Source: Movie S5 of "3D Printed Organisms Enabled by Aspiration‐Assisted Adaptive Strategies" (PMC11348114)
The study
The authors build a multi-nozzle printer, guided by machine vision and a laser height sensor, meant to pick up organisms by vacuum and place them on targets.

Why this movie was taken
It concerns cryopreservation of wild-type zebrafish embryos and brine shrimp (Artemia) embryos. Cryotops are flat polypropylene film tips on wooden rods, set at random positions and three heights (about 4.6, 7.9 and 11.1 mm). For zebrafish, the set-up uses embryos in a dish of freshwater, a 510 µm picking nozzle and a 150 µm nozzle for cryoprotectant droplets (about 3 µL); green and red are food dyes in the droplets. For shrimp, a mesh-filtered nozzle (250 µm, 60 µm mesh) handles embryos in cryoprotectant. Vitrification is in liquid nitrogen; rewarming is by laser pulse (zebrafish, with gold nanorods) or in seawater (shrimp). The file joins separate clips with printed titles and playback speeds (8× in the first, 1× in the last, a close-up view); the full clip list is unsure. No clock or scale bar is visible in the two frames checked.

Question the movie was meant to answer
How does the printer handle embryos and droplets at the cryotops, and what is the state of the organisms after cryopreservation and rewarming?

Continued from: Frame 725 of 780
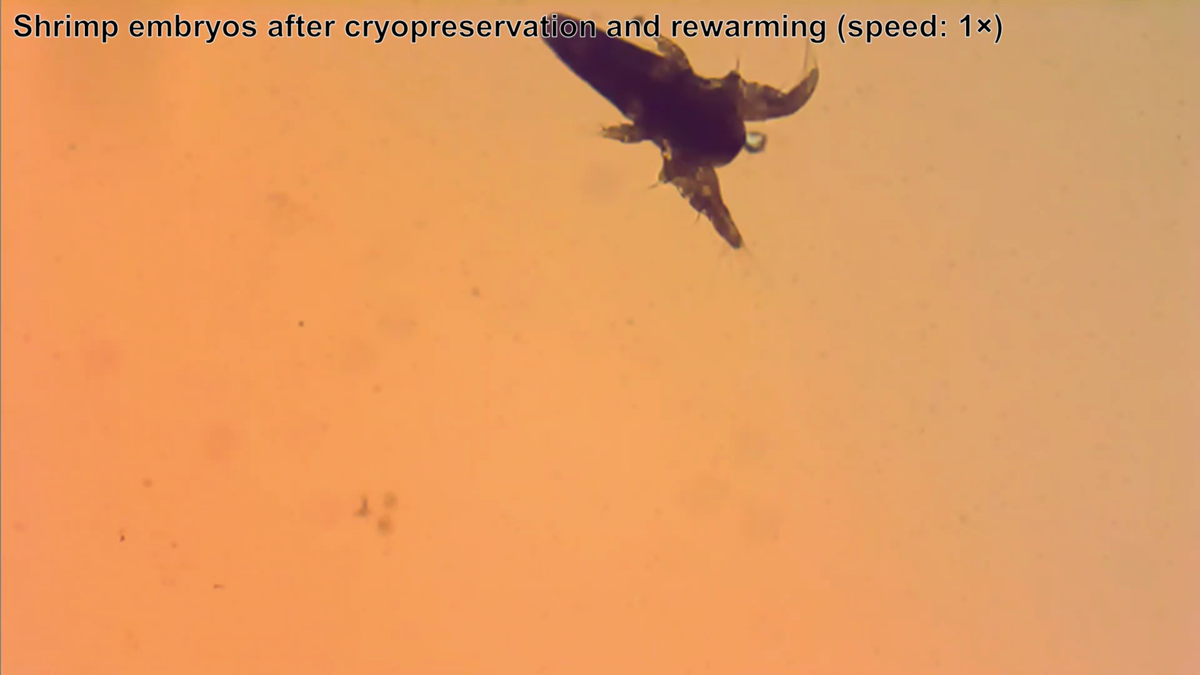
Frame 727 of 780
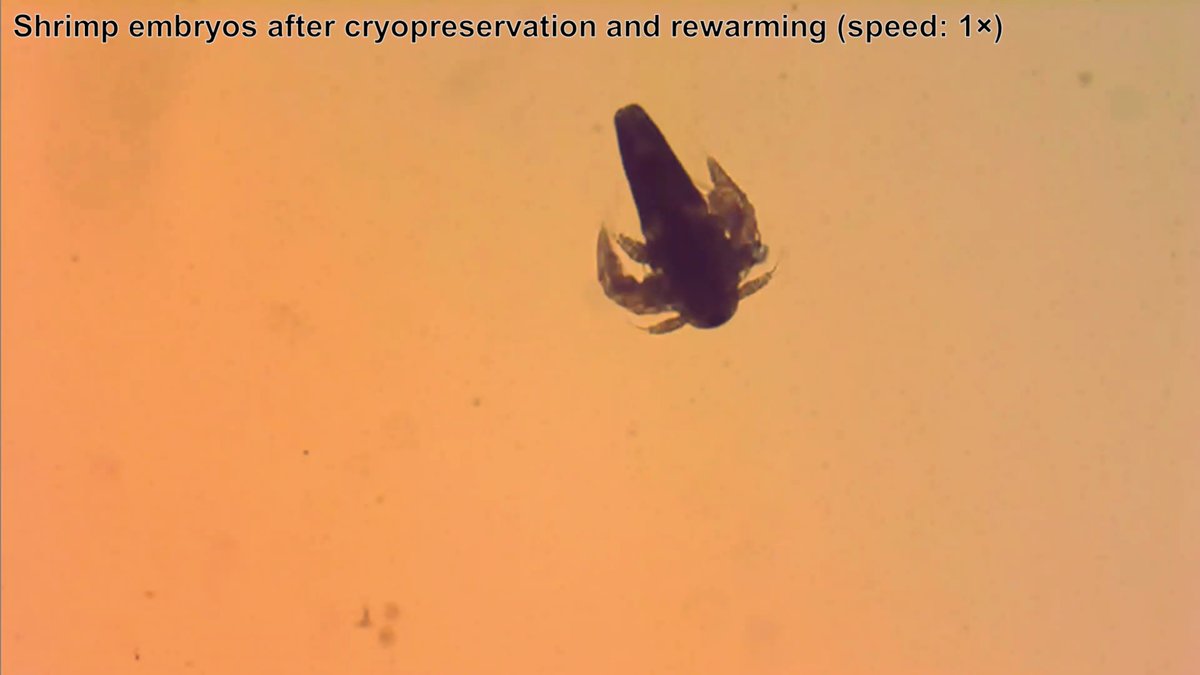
The nauplius has made another power stroke, and most of its output went into turning. Its second antennae, pointing ahead a moment ago, now lie swept back beside the trunk, and the long axis has swung by roughly 30° without the body bending. The whole field shifted too, which exaggerates the advance. Measured against drifting particles and the clear sphere it passed, the head gained only about a quarter of a body length.

The antenna on the outside of the turn has reached farther back than the inner one, which supports unequal stroking. Probably the neural drive to the two sides differs in strength or timing, though the sphere could also have obstructed a limb.

A slender first pair of antennae now shows at the head, beside the second antennae and the presumed mandibles. All three naupliar limb pairs therefore appear to have formed, consistent with well-preserved patterning. In other work the first pair is mainly sensory.

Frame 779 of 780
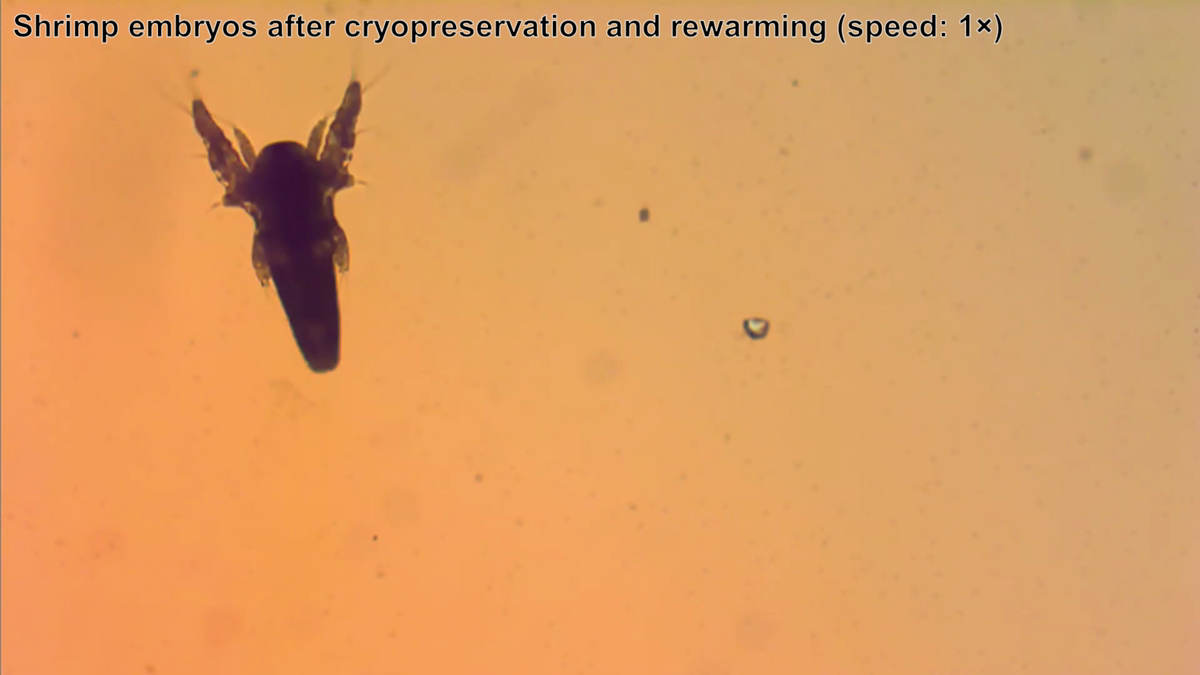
The nauplius turns right round, swinging its long axis through roughly 190° in one direction over at least eight further power strokes, so its motor control holds up well beyond a single sweep. After a small field shift at the start, the nearby particles stay fixed, so this motion is its own. It travels nearly two body lengths along a curve, surging on the backward sweeps.

The trunk stays straight throughout, so the limbs do the steering. The heading changes both as the antennae sweep back and as they swing ahead, with the fastest turn, about 75°, spread over one forward swing and the sweep that follows. Viscous drag should stop a passive spin quickly, so unequal strokes, uneven recovery or fine limb movements probably act together, though brief strokes could be missed. The turn continues well clear of the sphere, which weakens my idea that it obstructed a limb. Since the larva earlier swung to both sides, a fixed left–right weakness is not needed to explain it. The mandibles lie back when the second antennae point ahead, probably reflecting different stroke timing.

The last posture is nearly symmetrical, with all three limb pairs extended. This larva is functional, but without counts or unfrozen controls, survival rate and later growth remain unknown.

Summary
Cryopreservation has to load water-rich embryos with cryoprotectant in a volume small enough to cool to a glass. Suction moved three zebrafish embryos singly from freshwater to bare films (picks by frames 41, 183 and 223), each as a clear bead pressed down until the film bent. Dyed cryoprotectant then covered each one, by frames 139, 183 and 271, so exposures were staggered; the third droplet was topped up with a second dye by frame 345. Cooling and rewarming are not shown. A rewarmed zebrafish embryo with eyes, yolk and segmented trunk lay still to frame 389. After two abrupt changes it was partly out of its chorion by frame 421; later motion looked passive (475).

Brine shrimp embryos, already sharing cryoprotectant, were lifted from a settled layer by a strong pulse of flow before each pick, probably packed against the mesh, and delivered as small domes of nearly equal size by frames 533, 635 and 677. After another cut, a nauplius with three limb pairs swam by at least fifteen antennal strokes and turned both ways (679–779).

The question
The movie answers partly. Handling is clear: zebrafish embryos are placed singly, then covered (frames 41–271, with a second dye by 345), whereas shrimp embryos arrive in groups with their cryoprotectant (533–677). All six films received their load without visible spill, although small injuries and embryo numbers cannot be resolved.

The outcome is clearest for shrimp: one nauplius has coordinated limbs and swims (679–779). The zebrafish embryo is well formed with clear tissue, but its abrupt turn and exit (389–421) could be cuts or handling, and no heartbeat is resolved. If it was frozen at the high cell stage, as in a related method (PMC10990426), its organs developed after rewarming. Vitrification and rewarming are unseen, the animals cannot be traced to these films, and there are no counts or unfrozen controls, so survival rate remains unknown.

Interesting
First, the zebrafish embryo's turn and its exit from a slack, indented chorion are each abrupt (389–421), and the chorion's grains change pattern with the turn. This may be vigorous hatching, a chorion weakened by freezing or laser heating, assisted release, or cuts. Confidence in any one is low. Compare hatching time and chorion stiffness in untreated, cryoprotectant-only and laser-only embryos, filmed continuously.

Second, a bright, curled outline formed inside the third droplet as it was covered, then smoothed into a pale patch (271–313), and the first droplet did much the same (93–111). Carried-over water may briefly dilute cryoprotectant at the embryo, making its dose uneven. Confidence is moderate, since dome refraction could contribute. Put a fluorescent tracer in the carried water, vary its volume, and measure embryo shrinkage and survival.

Third, the nauplius turned through about 190° one way with a straight trunk, partly while its antennae swung ahead (727–779). This could be normal steering or a lasting left–right deficit; its earlier swings to both sides (679–725) favour steering. The turning is certain; its cause is not. Track stroke angles and turn direction in many rewarmed and control larvae; a deficit would give a consistent bias.

